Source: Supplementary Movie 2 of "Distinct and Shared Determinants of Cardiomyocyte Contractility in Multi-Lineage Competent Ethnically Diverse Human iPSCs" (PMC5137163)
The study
The authors differentiate several human induced pluripotent stem cell lines, and the human embryonic stem cell line H9 (WA09) as a comparison, into several cell types including cardiomyocytes. They compare how the lines behave and their gene expression and chromatin marks. Cardiomyocyte cultures are also tested in custom moulded silicone (PDMS) microwell arrays.

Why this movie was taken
It is part of setting up the microwell assay, using the H9 line. Cells were differentiated towards cardiomyocytes in a high-density flat culture, dissociated into single cells and seeded into the array; the caption refers to day 5. Phase-contrast microscopy, live, with no fluorescent marker, so grey levels report only optical contrast. Single panel showing part of a regular grid of round wells, each 200 µm across. The movie plays at 1X (real-time) speed; no clock or scale bar is printed, and the frame interval and total duration are not stated.

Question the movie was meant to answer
How are the cells arranged in the wells, and what movement, if any, is seen in the wells and in the areas between them?

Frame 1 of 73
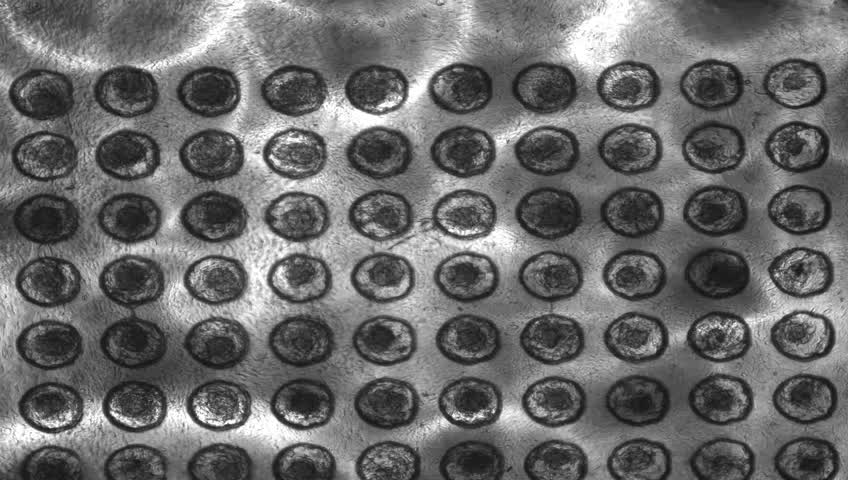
The H9-derived cells, seeded as single cells, have gathered into one main compact aggregate in most of the 200 µm wells. Each aggregate is dense enough to look dark in phase contrast, and it often sits off-centre with a paler, textured zone around it that is probably thinner cell material on the well floor. In other systems, dissociated cells confined on silicone re-form cadherin contacts, and actomyosin tension pulls them into a compact mass; this frame shows only the outcome. The aggregates differ in size and density: some nearly fill the well, others are small or loose, perhaps because seeding, survival or attachment was uneven.

The plateau between wells is not bare. It carries a fine, fibrous-looking grain and a few strands, suggesting a thin sheet of spread cells that could link neighbouring wells, although silicone texture may contribute.

Differentiated cardiomyocytes can beat spontaneously: membrane depolarisation admits calcium, the sarcoplasmic reticulum releases more, and sarcomeres shorten. Gap junctions pass the depolarisation between touching cells. The movie therefore tests whether aggregates contract, and whether they do so separately or in time with each other and with the cells between them. One still frame cannot reveal beating, and without a marker it cannot identify which cells are cardiomyocytes.

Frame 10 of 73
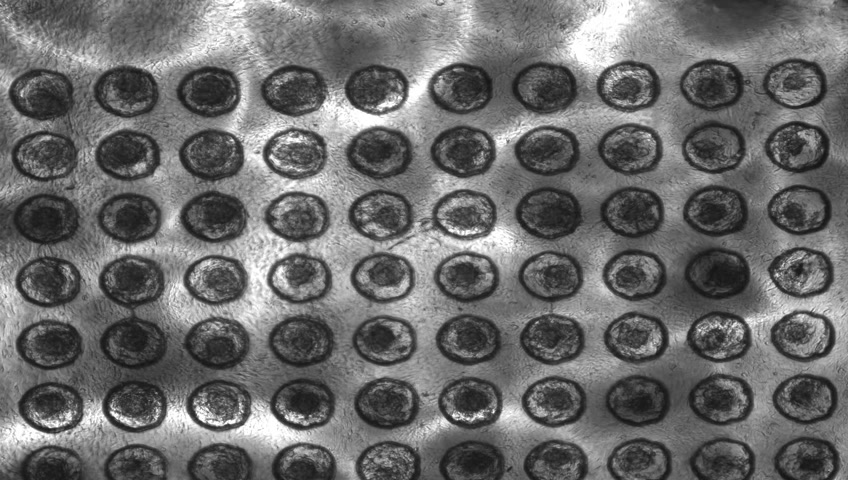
The aggregates are beating inside their wells. In most wells the dense core twitches for one or two frames, shifting by a few micrometres at most, and returns to the same rest position while the well wall stays put. That reversible shift is what cardiomyocytes produce when calcium entry triggers sarcomere shortening and calcium removal lets them lengthen again. It is easy to miss because the whole movement is small beside a 200 µm well.

The wells do not all fire together. Those in the left-hand columns contract around frames 4 to 5, many central and right-hand wells at frame 7, and the columns just left of centre at frame 9. Neighbours therefore tend to share a beat, which suggests coupling between wells, while separate neighbourhoods keep their own timing.

The bright rim in the margin beyond the top wells fades only gradually, with no twitch-like step. It probably comes from something out of focus above the cells and says little about contraction.

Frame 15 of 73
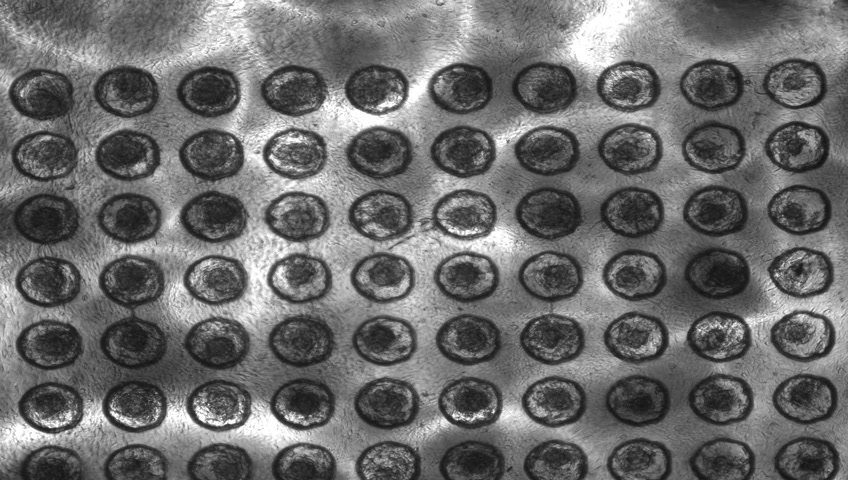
The left half of the array keeps beating while most of the right half rests. Aggregates in the left-hand and centre-left columns twitch at about frames 11 and 13 and relax between, so some wells complete two shorten-and-relax cycles within these few frames. Several central aggregates start a beat of their own at frame 15.

This split shows that the array does not have one pacemaker. Each neighbourhood probably follows its fastest spontaneously depolarising cells, and the excitation recruits nearby wells but dies out before crossing the array. The resting wells on the right are not necessarily poor in cardiomyocytes, since many of them contracted at frame 7.

Most of the plateau stays still while the aggregates beside it move. Any cells spread there either contract too weakly to see or are mostly not cardiomyocytes. The blurred shading over the margin changes little and does not follow the beats.

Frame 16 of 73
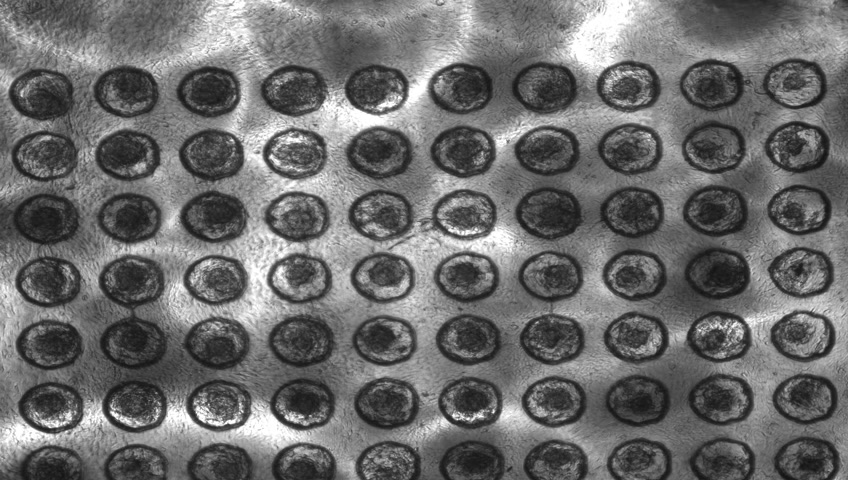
The central aggregates are in mid-beat: many wells from the centre toward the right are shortened at frame 16, while the left-hand wells, which fired a few frames earlier, have relaxed. Most of the lower-right corner also rests. Neighbouring wells contract as a group and distant ones do not, as expected if excitation spreads locally and fails at longer range.

The broad, blurred shade around the darkest well also changes within this one frame, drawing back from the side nearest the array's edge. It has smooth, rounded outlines that ignore the well boundaries, and the walls and plateau under it hold still. It is therefore probably a fluid lens above the cells, such as condensation on the lid, rather than a contracting sheet. It coincides with the central beat only by chance as far as this frame can tell, and the beat itself is seen in the sharp texture of the cores.

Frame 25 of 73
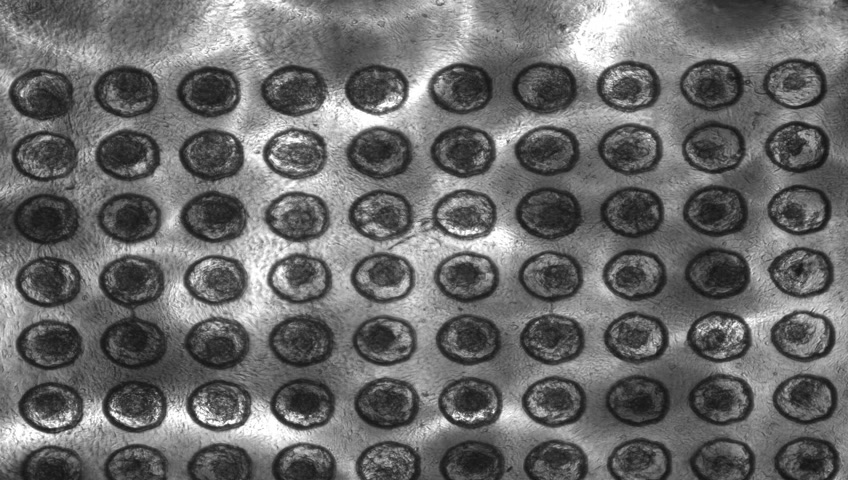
Beats continue to move from one neighbourhood of wells to another. The central aggregates relax by frame 17 and most then pause. The columns left of centre fire at about frame 18, the left-hand columns at 19 and again at 21 to 22, and the centre-left and lower-right wells at 24. Wells close to the array's right edge join some of these beats.

Many left-hand aggregates contract up to about one frame after those left of centre. That order would fit excitation spreading from one neighbourhood to the next, although the frames are too sparse to follow a wavefront or give a speed.

The intervals are uneven, and the central wells skip several rounds. Immature stem-cell-derived cardiomyocytes often pace irregularly, and conduction through scattered, thin connections between wells could also fail from beat to beat. The blurred shading above the array stays nearly fixed through all of this, so it is not reporting the contractions.

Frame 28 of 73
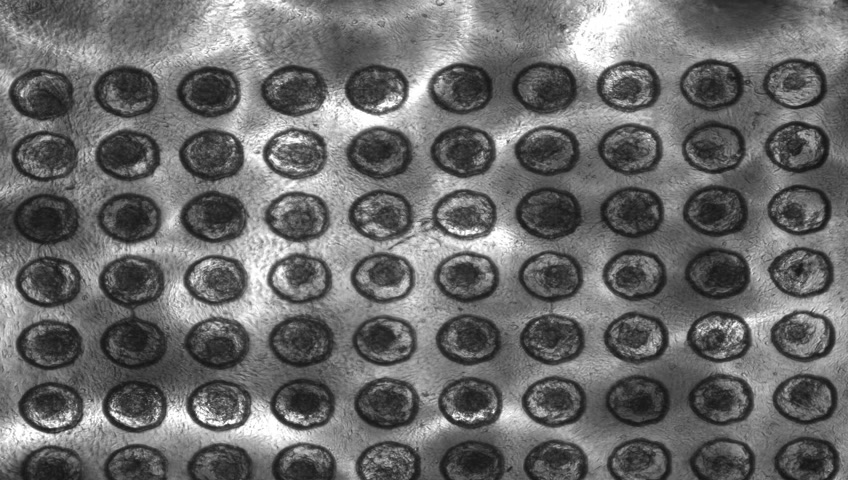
Two groups of aggregates beat in turn. Many central and right-hand wells contract at frame 26, nearly every well rests at 27, and the left edge and centre-left wells contract at 28.

The strands on the plateau between two central wells give evidence for a living link. A small patch holding them shifts at frame 26 together with both neighbouring aggregates and settles back as they relax. The strands are therefore probably cell processes or matrix attached to contracting tissue, rather than marks on the silicone. Whether they carry depolarisation or are only pulled by the aggregates cannot be told from movement.

Most of the plateau does not move with them, so contraction is concentrated in the aggregates and a few bridging patches. That makes sense mechanically: a compact three-dimensional cluster has cardiomyocytes pulling on each other, whereas a thin layer bound to the silicone is held almost immobile.

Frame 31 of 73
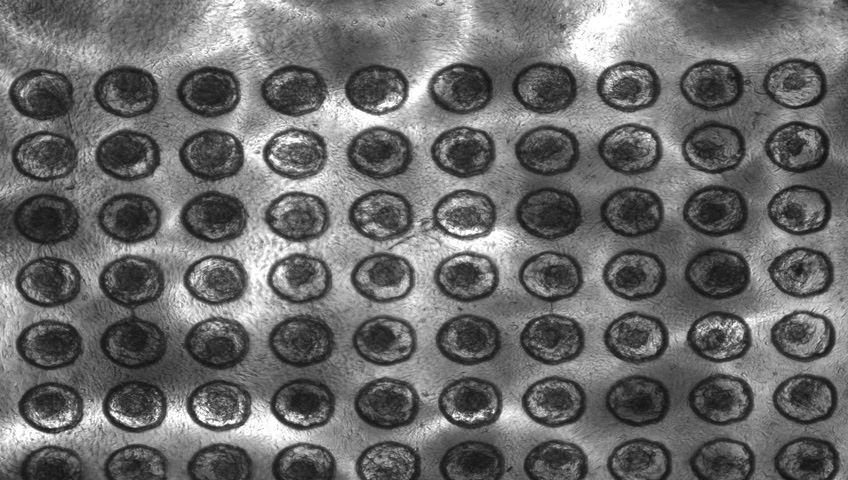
The aggregates that contracted at frame 28 have mostly relaxed by 29. Wells along the left side shorten again at 30 while the centre-left wells stay relaxed, and almost all rest at 31. The left side can therefore beat without its neighbours, so the two groups are only partly coupled.

The most striking change is not a contraction. At frame 29 two adjoining rounded shadows over the central wells join, and one gains a sharp, nearly circular bright rim about 750 µm across, spanning about three wells. The rim has largely gone by 30. Two water drops merging on the lid, then spreading and flattening, would give smooth circles that ignore the well grid. A cardiomyocyte sheet pulling across several wells should also tug the plateau grain and well contents sideways, which is not seen. The bright patches in some wells at that moment are therefore probably redirected light.

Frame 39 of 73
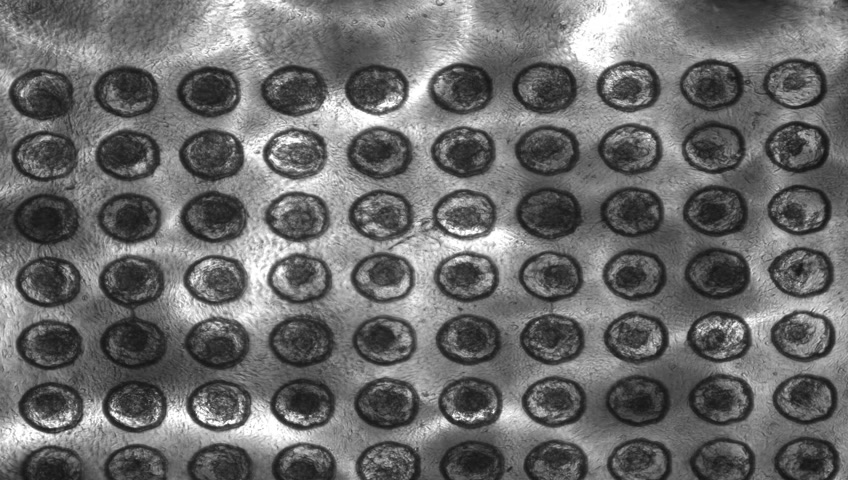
Almost every assessable aggregate beats at least once here, and twice the beat is nearly array-wide. At frame 33 about half the wells are shortened together, from the left columns to the lower right, with some left-hand wells following at 34. Central wells then twitch at 35 and 37, and at 38 about half the array contracts again before relaxing by 39.

Neighbourhoods that usually fire separately can therefore fall into step. Coupled oscillators with different natural rates do this when one group's excitation arrives while the next has recovered enough to respond. Loss of step soon afterwards suggests the links are weak. In other work, cardiomyocyte networks joined only through fibroblasts synchronise, lose synchrony and regain it (PMC3123623), so a thin layer containing non-muscle cells could act in this way here.

The broad shading over the central wells barely changes while the aggregates beat beneath it, which separates it from their contraction.

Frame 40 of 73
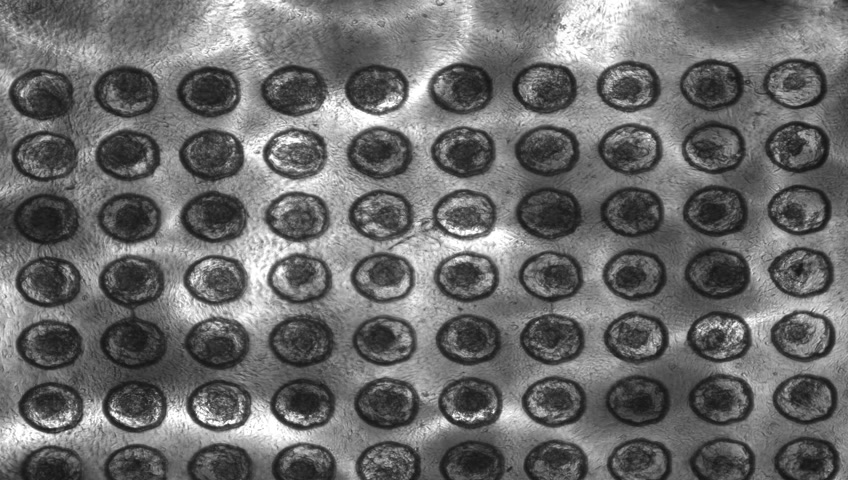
The aggregates are at rest between beats. Only a few wells show any twitch at frames 39 and 40, after the near array-wide contraction one or two frames earlier, so the cores have returned to their relaxed positions. At this stage of the cycle the cardiomyocytes have presumably cleared calcium back into the sarcoplasmic reticulum or out of the cell, and their sarcomeres have lengthened.

The large change in the margin happens while the tissue below is relaxed. Within one frame the bright patch above the upper-right wells loses intensity and the shading around it redistributes along a smooth, rounded edge. An event that comes in the pause, crosses the well grid and leaves the cores, walls and plateau in place is unlikely to be a heartbeat-like twitch. A fluid drop shifting or merging above the culture is more probable.

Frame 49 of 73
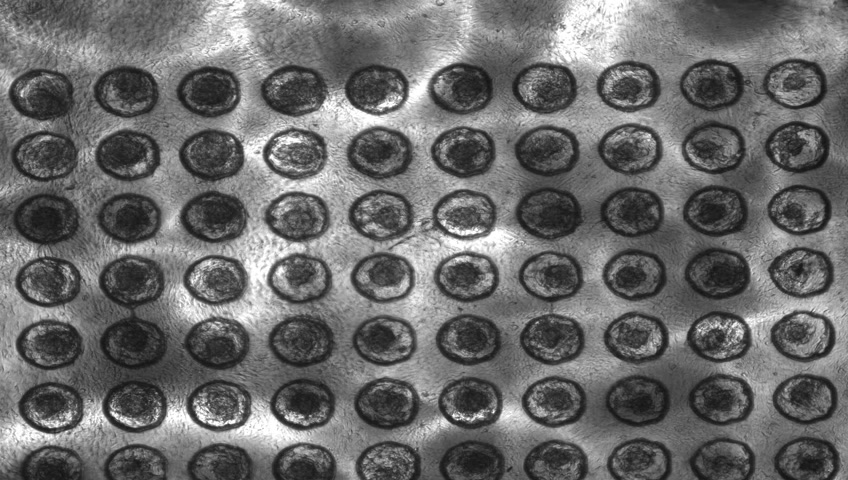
Beating alternates between neighbourhoods over this interval. Central and right-hand aggregates contract at about frame 42, left and centre-left ones at 44, the centre-left columns again at 46, and the centre and right at 48 to 49. Most wells take part at least once. Wells a few columns apart are thus often in opposite phases, one group relaxed while the other is short, and the gaps between beats vary from about two to six frames.

The short strand joining two wells near the left side does not visibly move with either aggregate. It may be slack, not attached to muscle, or a feature of the silicone. Strands between wells are therefore not all alike, since the one between the central wells shifts with its neighbours again at 42 and 48.

The shading over the left edge of the array jumps between frames 42 and 43 and then holds. A beat should relax within a frame or two, so this lasting step probably again belongs to fluid above the cells.

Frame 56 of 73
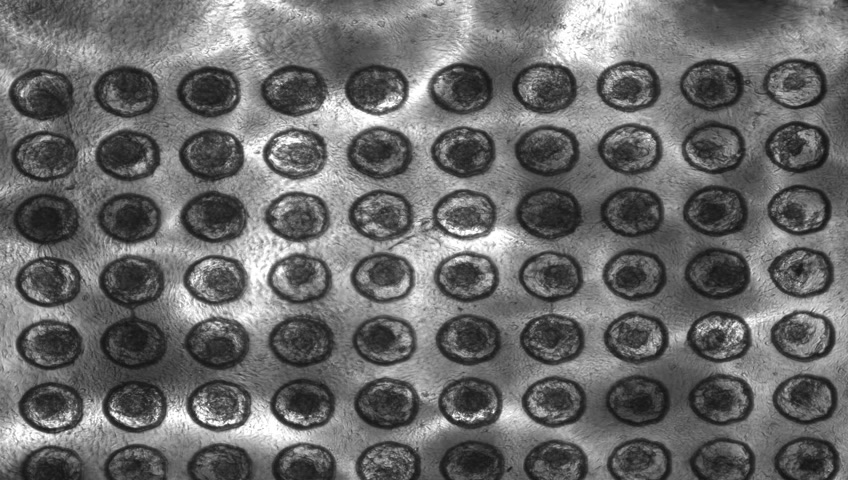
The aggregates keep beating, again in groups. Left and centre-left wells contract at frame 50, with several left-hand wells peaking one frame later at 51. Central and right-hand wells follow at 53, and the left and centre-left groups fire again at 55 to 56. The short lag on the left repeats the earlier order, so it is probably the same path of spread.

A few patches of plateau move with the wells they lie between. One between the first two wells of the outermost left column shifts at 50 to 51 with both, and the crossed strands between two central wells shift weakly at 53. Such patches are good candidates for cell bridges carrying force, and perhaps gap-junctional current, from well to well. Most plateau between wells stays still, so these bridges are sparse. This could explain why synchrony is local and sometimes breaks.

The blurred shading is steady throughout, so its earlier jumps set no beat rate.

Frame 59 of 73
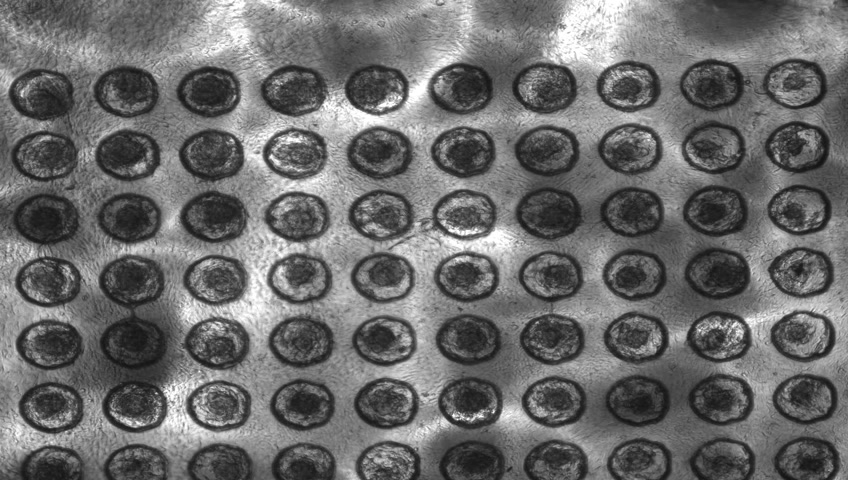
The upper-left part of the array beats across this step. The assessable wells are relaxed at frame 57, about a third are shortened at 58, almost all of them in the left half, and at 59 the centre-left ones have relaxed while several left-hand columns are still short. The later relaxation on the left matches its later activation in earlier beats. Most wells on the right stay at rest.

Over the lower-left wells the blurred shade gathers into a smaller, darker patch, the bright band below fades, and a cluster of rounded outlines rearranges across many wells. This starts at 57, before the beat at 58, and keeps building as some aggregates relax. Its smooth, overlapping circles look like several drops merging above the culture, so a contracting sheet is an unlikely cause.

Light is redirected strongly in the wells under this shade, so whether they beat here cannot be judged. Their paler or darker cores are probably part of the same optical change.

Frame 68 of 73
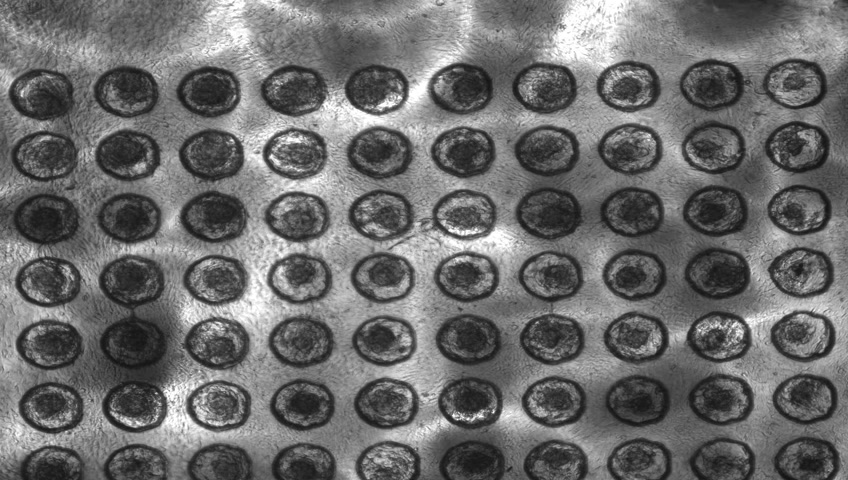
Nearly every assessable aggregate beats here, but the active neighbourhood changes. Central and right-hand wells contract at about 61 and again at 63 to 64, when they are joined by some centre-left wells. The centre-left columns fire at 66, and at 68 most of the left and centre-left wells contract together. Many left-hand aggregates had been silent from about 60 until then, while the centre and right fall silent after about 65.

These pauses and restarts show that a still aggregate is not a dead one. Each neighbourhood probably stops when its own pacemaking cells pause or when excitation from next door fails to cross. Temporary arrest of synchronous beating has also been seen in paired cardiac spheroids (PMC8313529).

The compact shade over the lower-left wells keeps its form throughout, while wells around it contract and relax several times. It is therefore not a contracture, and probably remains a drop of fluid above the cells.

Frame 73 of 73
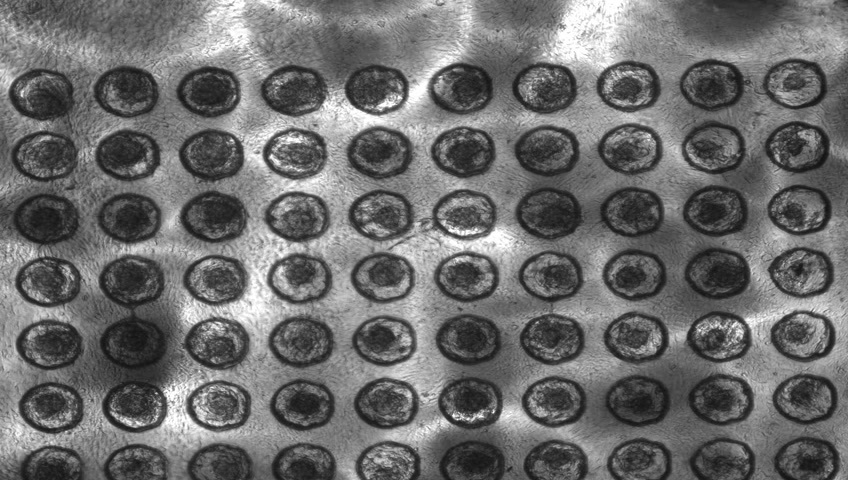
The array ends with its left side still beating and its right side paused. Left-hand aggregates are still short at frame 69, just after the centre-left ones relax. A few centre-left and lower wells twitch at 71, and at 73 most wells of the upper-left group have shortened again. Most wells on the right stay at rest from 68 onward. The shading over the upper-left corner shifts slightly at 72, before this last beat, and the compact shade over the lower-left wells persists, so neither follows the contractions.

Across the movie, cells that were seeded singly have become working contractile clusters, usually one per well. Almost all of them twitch repeatedly, by a few micrometres at most, against walls that do not move. Neighbours tend to beat together and distant wells do not, which points to local coupling with more than one pacemaking region. Most of the plateau stays still, apart from a few patches that move with the wells beside them.

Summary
H9-derived cells seeded as single cells have settled into an array of 200 µm wells, where most form one compact aggregate, often off-centre with thinner material around it. Cadherin adhesion and actomyosin tension drive such compaction in other systems; here it is complete by frame 1. Times are frame numbers, because the interval is unstated.

The aggregates beat throughout. Each core shifts by a few micrometres at most for one or two frames and returns, while the well walls hold still. This is the movement expected from calcium-triggered sarcomere shortening and relaxation. Beats are irregular and come in groups of neighbouring wells: for example left-hand wells at 5, 11 and 22, central wells at 7, 26 and 53, and about half the array together at 33 and 38.

Broad, blurred shading also jumps (16, 29, 40, 43, 57–59, 72). Its smooth, merging circles cross the well grid, do not relax like a beat and can change while the aggregates rest. It is probably condensation or other fluid above the culture.

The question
The movie answers the question. From frame 1 onward the cells are arranged mostly as one dense aggregate per well, uneven in size, with a grainy plateau that probably carries thin cell material.

In the wells, movement stands out from the plateau background in 66 of the 70 visible wells, and most wells twitch several times. The authors' caption likewise reports contractile clusters in 396 of 400 wells. Neighbouring wells tend to beat together (mean correlation about 0.5), and this falls to about zero four wells away, so coupling is local. Many left-hand wells contract up to one frame after those left of centre (18–22, 50–51, 58–59).

Between the wells most of the plateau stays still. A few patches, including strands between two central wells, move in step with the wells they separate. Twitches last only one or two frames, so the true beat rate, twitch shape and conduction speed cannot be measured.

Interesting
Wells separated by silicone share beats. Thin cell bridges could carry current, as fibroblasts can between cardiomyocyte networks, with synchrony sometimes lost and regained (PMC3123623). Force could also couple them: cardiac spheroids that did not touch synchronised through a shared movable surface (PMC8313529). The shared timing is clear; the route is unknown. Cutting a moving plateau patch, or blocking gap junctions during calcium imaging, would separate the two.

Neighbourhoods pause and restart at different times: most central wells rest from 17 to 25, many left-hand wells from 60 to 67, and most right-hand wells after 68. Several pacemaker regions with intermittent conduction block could cause this. Confidence is moderate. Faster voltage or calcium mapping, then pacing one corner, would test it.

Contraction is concentrated in the aggregates. Either cardiomyocytes collect in the wells, or cells on the plateau are too thin and too firmly attached to move visibly. Staining wells and plateau for cardiac troponin T and a fibroblast marker, with calcium imaging of both, would distinguish these.

